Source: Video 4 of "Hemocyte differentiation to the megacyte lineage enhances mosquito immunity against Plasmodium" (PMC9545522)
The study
The authors study the blood cells (hemocytes) of the malaria mosquito Anopheles gambiae, and ask how silencing Cactus, a suppressor of Toll signaling, affects these cells and the response to bacteria and Plasmodium. Megacytes are a large type of granulocyte, first defined by single-cell RNA sequencing.

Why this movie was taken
It is part of the basic description of granulocyte behaviour outside the body. Hemocytes were labelled inside adult females by injecting the red lipophilic dye Vybrant CM-DiI, which accumulates on intracellular vesicles (the caption calls it microvesicle staining). They were then perfused out, the plasma membrane was stained with CellMask (green), and the cells were placed on a glass-bottom slide. One megacyte is shown from the side (XZ), from confocal z-stacks taken every 5 min for 1 h. The printed clock runs from 0 to 1 h. Scale bar 5 µm. The caption gives no dsRNA treatment. Companion movies show a megacyte from above and a regular granulocyte in both views.

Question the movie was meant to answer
Seen from the side, what do the shape and contents of a megacyte do over an hour on glass?

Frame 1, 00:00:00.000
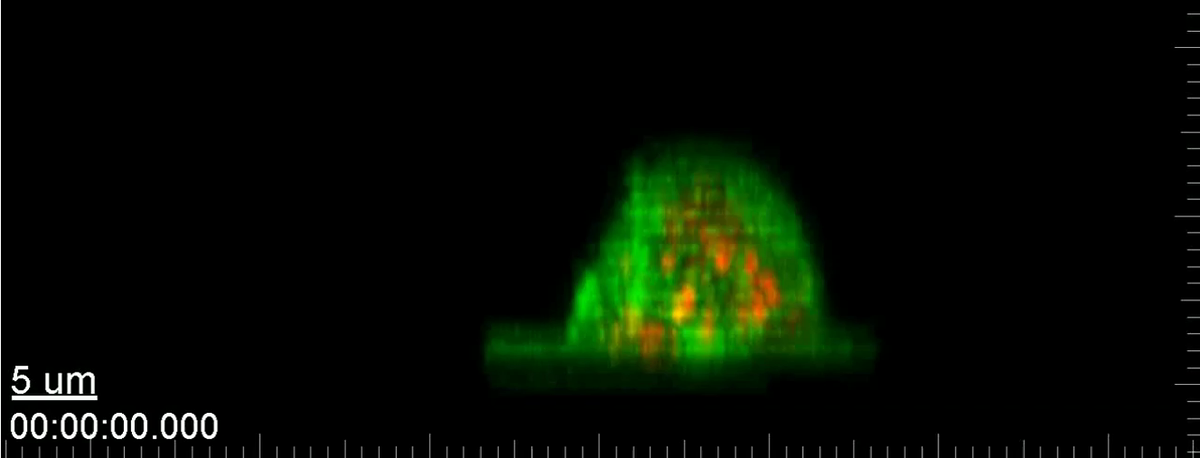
A megacyte, a large granulocyte of the mosquito's circulating immune system, has just been moved from hemolymph onto glass and has attached, but only its rim has begun to flatten. Granulocytes are the phagocytic hemocytes. In the body they circulate or stick to tissues, and in insects generally they adhere to foreign surfaces through integrin-type receptors, then push out actin-driven protrusions and spread. Bare glass probably engages that same program, so the hour ahead tests how far this cell can remodel its cortex and redistribute its contents without any added microbe.

CellMask outlines the plasma membrane of a steep dome, roughly 15 µm across its base and 12 µm tall, so most of the cell volume still stands above the substrate. A thin stained layer runs along the glass 3–5 µm beyond the dome on both sides. It is probably an early lamella: a companion megacyte seen from above already has a flat skirt at its first time point. Blur along the optical axis hides its true thickness, and everything off the cell has been cut from the display, so arriving debris would not be seen.

DiI, taken up while the cell was still in the mosquito, marks many separate vesicles. They occupy the core from the base to fairly near the top and are densest in the lower and middle cytoplasm. This suggests a well-stocked endomembrane system; whether these vesicles are endocytic, secretory or both cannot be told from the dye.

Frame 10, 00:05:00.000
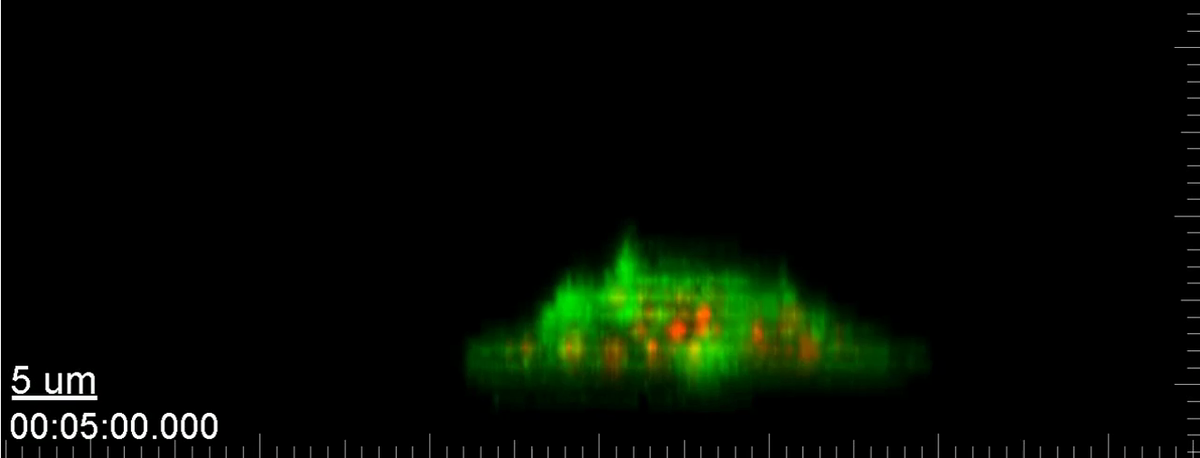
The megacyte has spread rapidly on the glass: within five minutes its body drops from about 12 to 7 µm tall, while CellMask-stained membrane along the substrate widens from about 23 to 27 µm. Sloping flanks now join the body to this basal layer, and DiI vesicles lie near its inner margins, as expected of a lamella continuous with the cell.

Actin polymerization at the rim, coupled to new adhesions, probably pulls the cell outward as its rounded cortex yields. Unfolding of surface membrane could supply the extra area. A pointed membrane projection on top may be a ruffle or a fold left behind as the dome sank.

The vesicles remain separate but now form a lower, wider band. They were probably carried with the flattening cytoplasm, though motor transport could contribute. Their retention and the advancing edges favour spreading over lysis.

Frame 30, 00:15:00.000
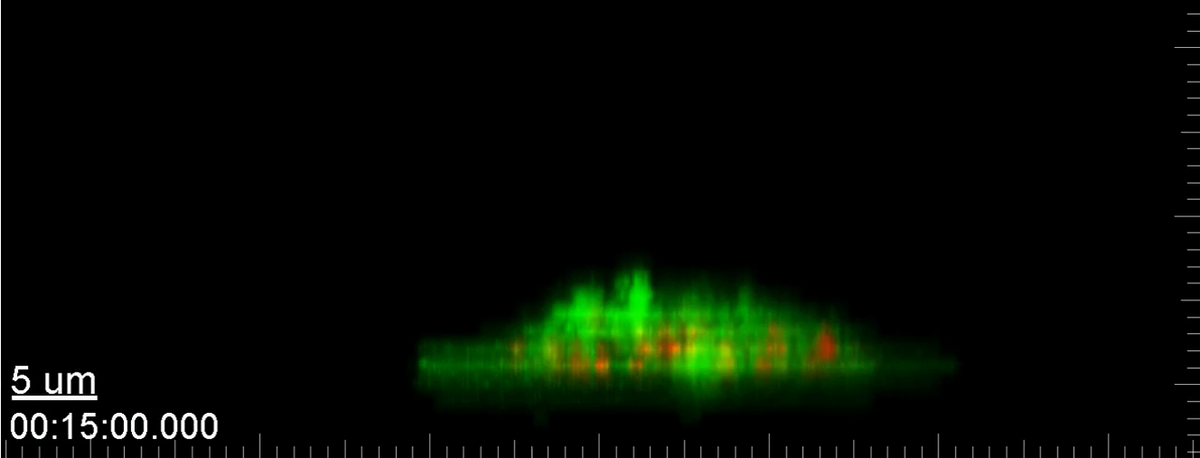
The megacyte keeps spreading, but more slowly. Its footprint grows from about 27 to 31 µm by ten minutes, then only to about 32 µm, while the body sinks from roughly 7 to 5 µm. Both margins advance, one somewhat farther than the other, so this is mainly spreading rather than migration. The slowdown probably reflects rising membrane tension and adhesion resisting actin-driven protrusion at the rim.

The apical projection persists, changing from a spike to a blunt, uneven crest beside another membrane-rich shoulder. Lasting ten minutes, it fits a fold of surplus membrane better than one brief ruffle, although repeated ruffling at the same site could look alike at this sampling.

DiI vesicles settle further into the lower cell body but leave the outer 5–7 µm of lamella largely empty. A dense actin network or simply its thinness may exclude them. A CellMask-rich patch near the base also persists; it could be folded ventral membrane or internalized dye.

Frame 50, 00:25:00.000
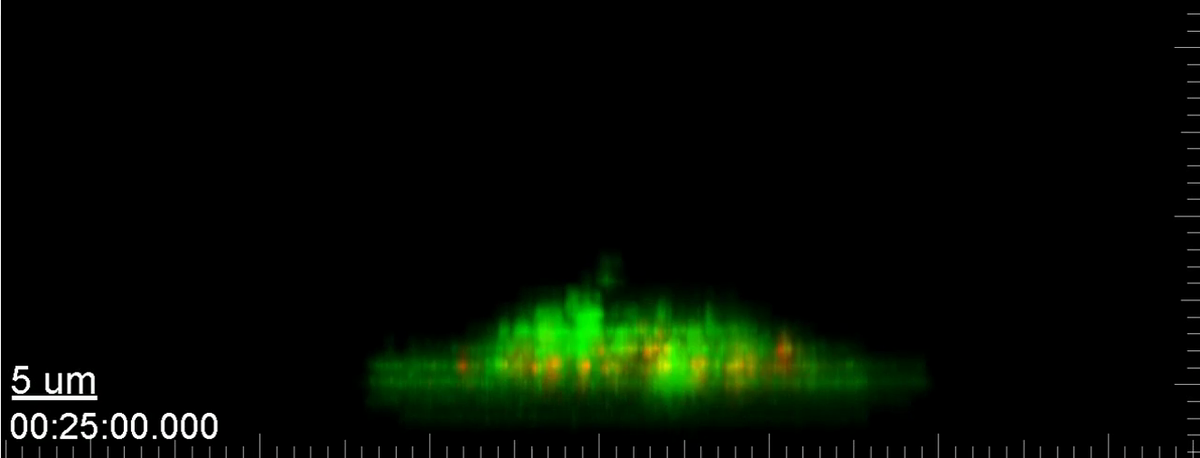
The megacyte is approaching a spreading plateau: its footprint gains only about 1 µm in ten minutes, to roughly 33 µm, and its body stays about 5 µm tall. Protrusion at the rim is probably now nearly balanced by membrane tension and actin retrograde flow, with adhesions holding the flattened shape.

One margin moves outward by about 3 µm while the opposite one moves inward by nearly 2 µm, and the crest and vesicles shift about 2 µm the same way. This looks like slow crawling but is probably mostly stage drift: in the companion top view of a megacyte, debris outside the cell shifts about 1.7 µm over the same interval, and the base here also changes height.

The crest keeps its place within the cell, further supporting a lasting fold. A faint membrane fragment above it, seen only at 25 minutes, could be a ruffle tip, shed membrane or debris.

DiI vesicles still avoid the outer lamella. Several now overlap more with CellMask, because CellMask brightens around them while their DiI does not fade. Endocytosed membrane may be reaching them, although stacking of surface and vesicles in a thinner cell could look similar.

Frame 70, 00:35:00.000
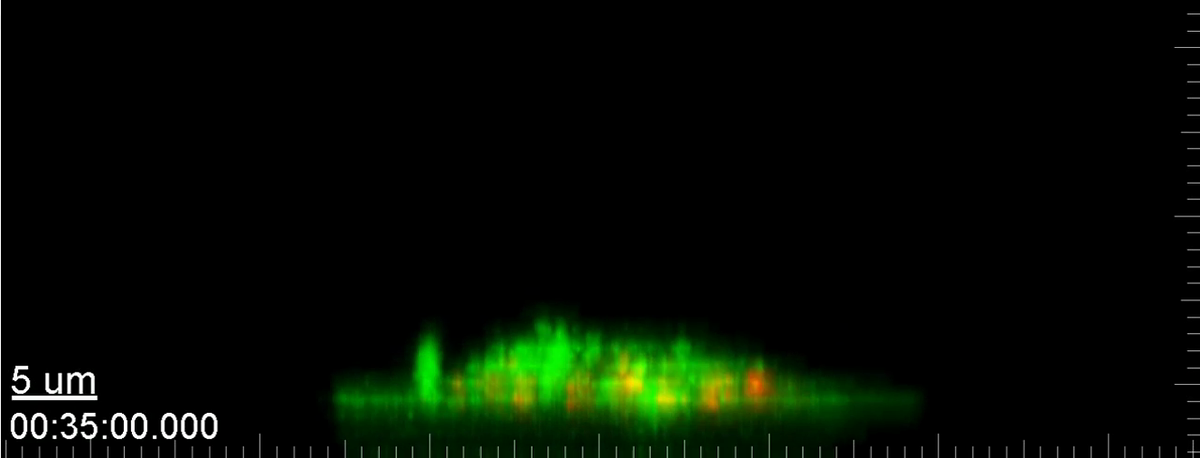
The megacyte still creeps outward near its spreading plateau, widening its footprint to roughly 35 µm. One margin moves out by about 2 µm while the opposite one barely moves, and the crest and vesicle-rich body shift about 1.3 µm toward the moving side. Polarized extension could do this, but so could nearly even spreading on a drifting stage, and that is more likely: in the companion top view of a megacyte, debris outside the cell shifts about 1.1 µm in the same ten minutes, and its earlier shifts also match this cell's in size and timing. Nothing here therefore requires crawling.

A compact, CellMask-rich upright structure, about 4 µm tall and lacking obvious DiI, has appeared by 30 minutes on the lamella, some 3 µm from the margin. By 35 minutes it lies over 1 µm closer to the body and about 5 µm from the margin. Actin retrograde flow probably carries it inward. It could be a dorsal ruffle or a membrane clump caught from outside: the companion megacyte overruns such a clump at its edge and draws it inward, and beads stuck to fibroblast lamellipodia ride rearward with actin (PMC5299216).

The crest persists, slightly lower. DiI vesicles remain in the body, many overlapping CellMask, which still leaves endocytic mixing and overlap in depth as alternatives.

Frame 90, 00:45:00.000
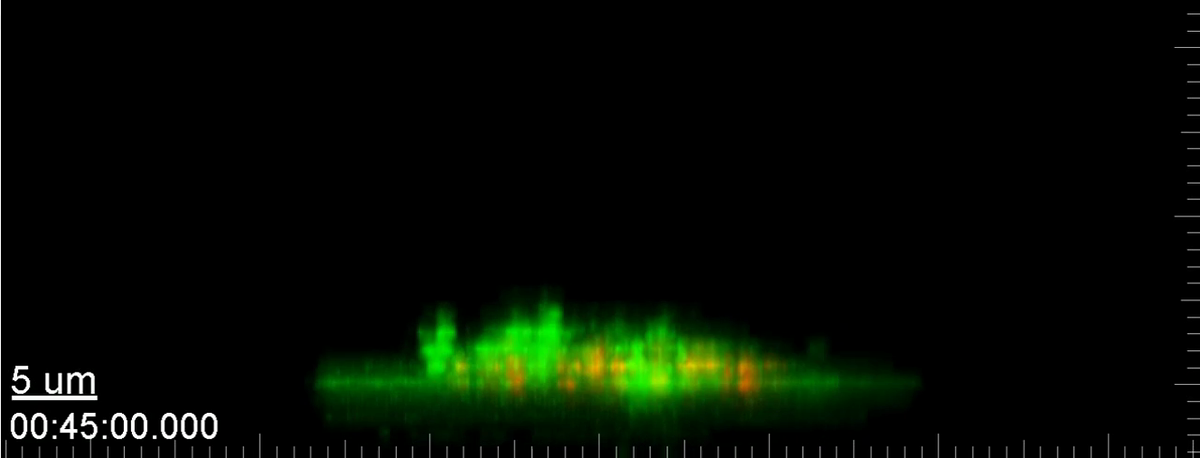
The megacyte is close to its spreading limit, while its upper membrane stays active. One margin gains about 1 µm by 40 minutes and then stalls. The opposite edge ends where it began, leaving a footprint of nearly 36 µm. The crest and main vesicle mass barely move, so the cell is not crawling.

The upright CellMask-rich structure drifts another 0.5 µm or so inward as the lamella extends beyond it, and by 45 minutes it broadens into an uneven, two-part form. This change argues against a rigid particle, but both a folding dorsal ruffle and a soft membrane clump stuck to the cell could deform like this while actin retrograde flow carries them. Its persistence over fifteen minutes as one compact object fits a captured clump at least as well as a ruffle. The crest briefly bears a fine spike at 40 minutes, suggesting that small protrusions form on a longer-lived fold.

DiI vesicles rearrange locally but stay out of the outer lamella. Their retention suggests that the cell remains intact and still separates organelle-rich body from thin, probably actin-rich periphery.

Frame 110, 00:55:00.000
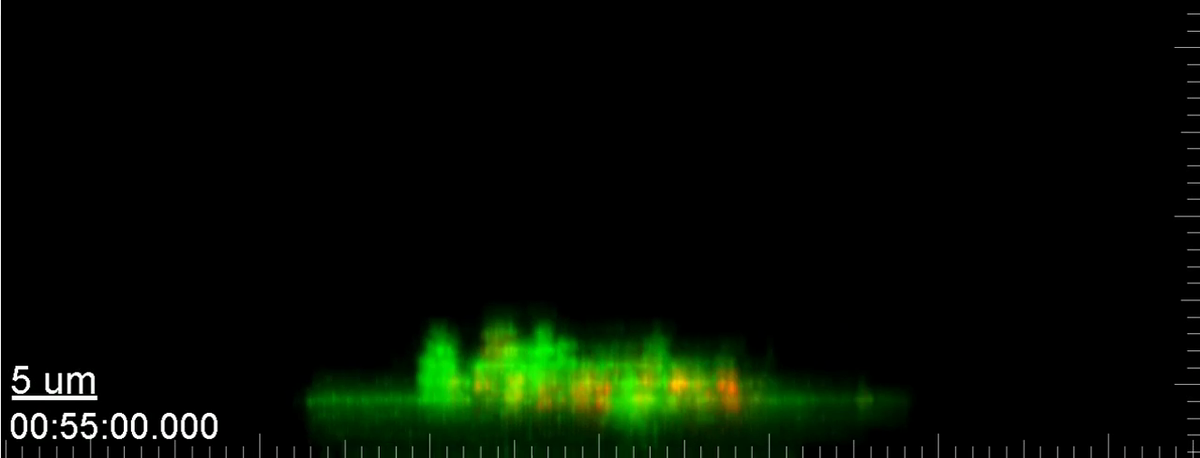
The megacyte has reached its spreading plateau: its footprint holds at about 35–36 µm, so rim protrusion now seems balanced by membrane tension and actin retrograde flow. Both margins, the crest and most of the DiI mass are steady to 50 minutes, then shift together by roughly 0.6 µm while the base drops about 1 µm. That common motion fits stage drift better than crawling.

The dorsal side remains active. The upright CellMask-rich structure stays about as tall but by 55 minutes is broader, and the gap between it and the body fills with stained membrane. The cell may be folding membrane up around it, or a soft attached clump may be flattening against the surface; a side projection cannot show whether its membrane is continuous with the cell.

Beside the crest, a new lobe carries DiI about 3–4 µm above the base, higher than most vesicles since the cell flattened. Vesicle-bearing cytoplasm may have been pushed into a dorsal bulge by local cortical contraction or flow; motor transport, or a labelled fragment landing there, could look similar. The outer lamella stays nearly vesicle-free, apart from one faint spot near the far margin.

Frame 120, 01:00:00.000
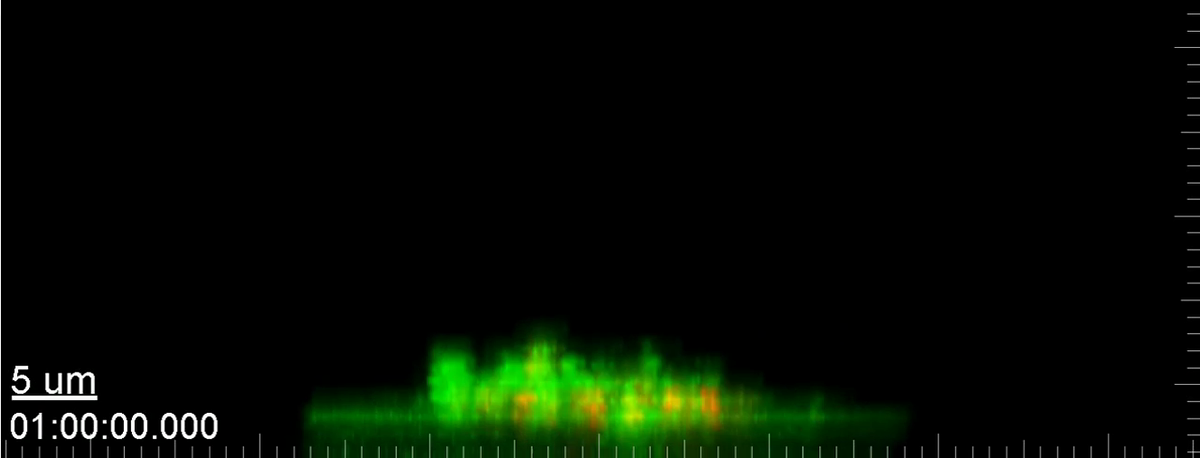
The megacyte holds its spread shape while material on top of it converges toward the body. Both margins stay put, keeping the footprint near 35 µm, yet the upright CellMask-rich structure moves inward by about 0.6 µm. On the opposite side, the nearest DiI vesicles shift inward by about 1 µm, and a faint spot, if it is the same one, by almost 3 µm. Opposite movements between fixed edges cannot be sideways drift and fit actin retrograde flow balancing protrusion at the rim, which would carry folds and attached particles alike. The roughly 1 µm drop of the whole cell is probably focus drift.

The separate DiI-bearing lobe is gone, and DiI now lies high within the crest, about 2.5 µm farther in. The lobe may have merged with the crest, or vesicles may have shifted between folds.

Over the hour, the cell flattened from about 12 to 5 µm, mostly within ten minutes, keeping most DiI vesicles in a central body ringed by thin lamella.

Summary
A megacyte placed on glass turns from a tall dome with a narrow skirt into a broad, thin-edged cell. Adhesion and actin polymerization at the rim, neither labelled here, probably drive this, with unfolding surface membrane supplying area. From 0 to 5 min the body drops from about 12 to 7 µm and the CellMask-stained footprint widens from about 23 to 27 µm. By 15 min the body is about 5 µm tall on a footprint of about 32 µm. Spreading then slows, probably as membrane tension and retrograde flow offset protrusion, and levels off at 35–36 µm by 45 min. One margin appears to advance more from 15 to 40 min, but the body shifts the same way, and debris in the companion top view of a megacyte shifts by similar amounts at the same steps. Stage drift therefore explains most of the asymmetry, and there is no good evidence of migration.

The dorsal surface stays active: a crest seen from 5 min, as the dome collapses, persists, and an upright CellMask-rich structure, present from 30 min, moves inward and broadens. DiI vesicles descend with the cytoplasm and remain mostly in the central body, leaving the outer lamella nearly empty. That retention favours an intact, spreading cell over lysis.

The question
On glass, this megacyte flattens to less than half its height and spreads about 1.5-fold in width. Most of the change occurs within 15 min, followed by slow extension and a plateau. The frames at 0, 5 and 15 min show the collapse clearly; those at 45–60 min show the plateau and continuing dorsal remodelling. Its DiI vesicles move from a tall core into a low, wide central band and rearrange there. Summed DiI in the projection falls about 30% in the first five minutes, when vesicles begin to overlap in view, then stays fairly steady, so there is no sign of progressive loss.

The answer is clear for this cell's shape but partial for its contents. Five-minute sampling and overlap in depth prevent vesicle tracking, and DiI does not identify the compartment. The companion top view of a megacyte agrees, its area growing from about 410 to 920 µm² and levelling off by 30–35 min, but it may be the same cell. The regular granulocyte in the companion top view stays about 12 µm wide and gains only about a quarter in area. One or two cells of each kind cannot show what is typical.

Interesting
1. The upright CellMask-rich structure moves inward from about 3 to 8 µm behind the margin (30–60 min), fast at first, and broadens. Retrograde flow probably carries it. It could be a dorsal ruffle or a captured membrane clump: the companion megacyte engages clumps at its edge and draws them in at a similar pace, and off-cell objects are cut from this view. If it is a clump, this may be an early step of phagocytic handling. I am fairly confident of the inward transport, not of the identity. Fast imaging with an actin reporter, added labelled beads and Arp2/3 inhibition would test this.

2. DiI vesicles remain out of the outer lamella and increasingly overlap CellMask from 25 min, as CellMask brightens around them without DiI fading. The exclusion is well supported; an actin barrier or simple thinness could cause it. Endocytic mixing is uncertain, because flattening also increases overlap. Endosomal markers, endocytosis inhibitors and higher-resolution colocalization would help.

3. The crest lasts from the dome's collapse to the end, so the fast spreading may draw on stored surface folds, as other spreading cells do (PMC3728925), and leave some unused. This is tentative. Electron microscopy at 0 and 15 min, membrane-tension measurements and blocking exocytosis could separate unfolding from vesicle-supplied membrane.

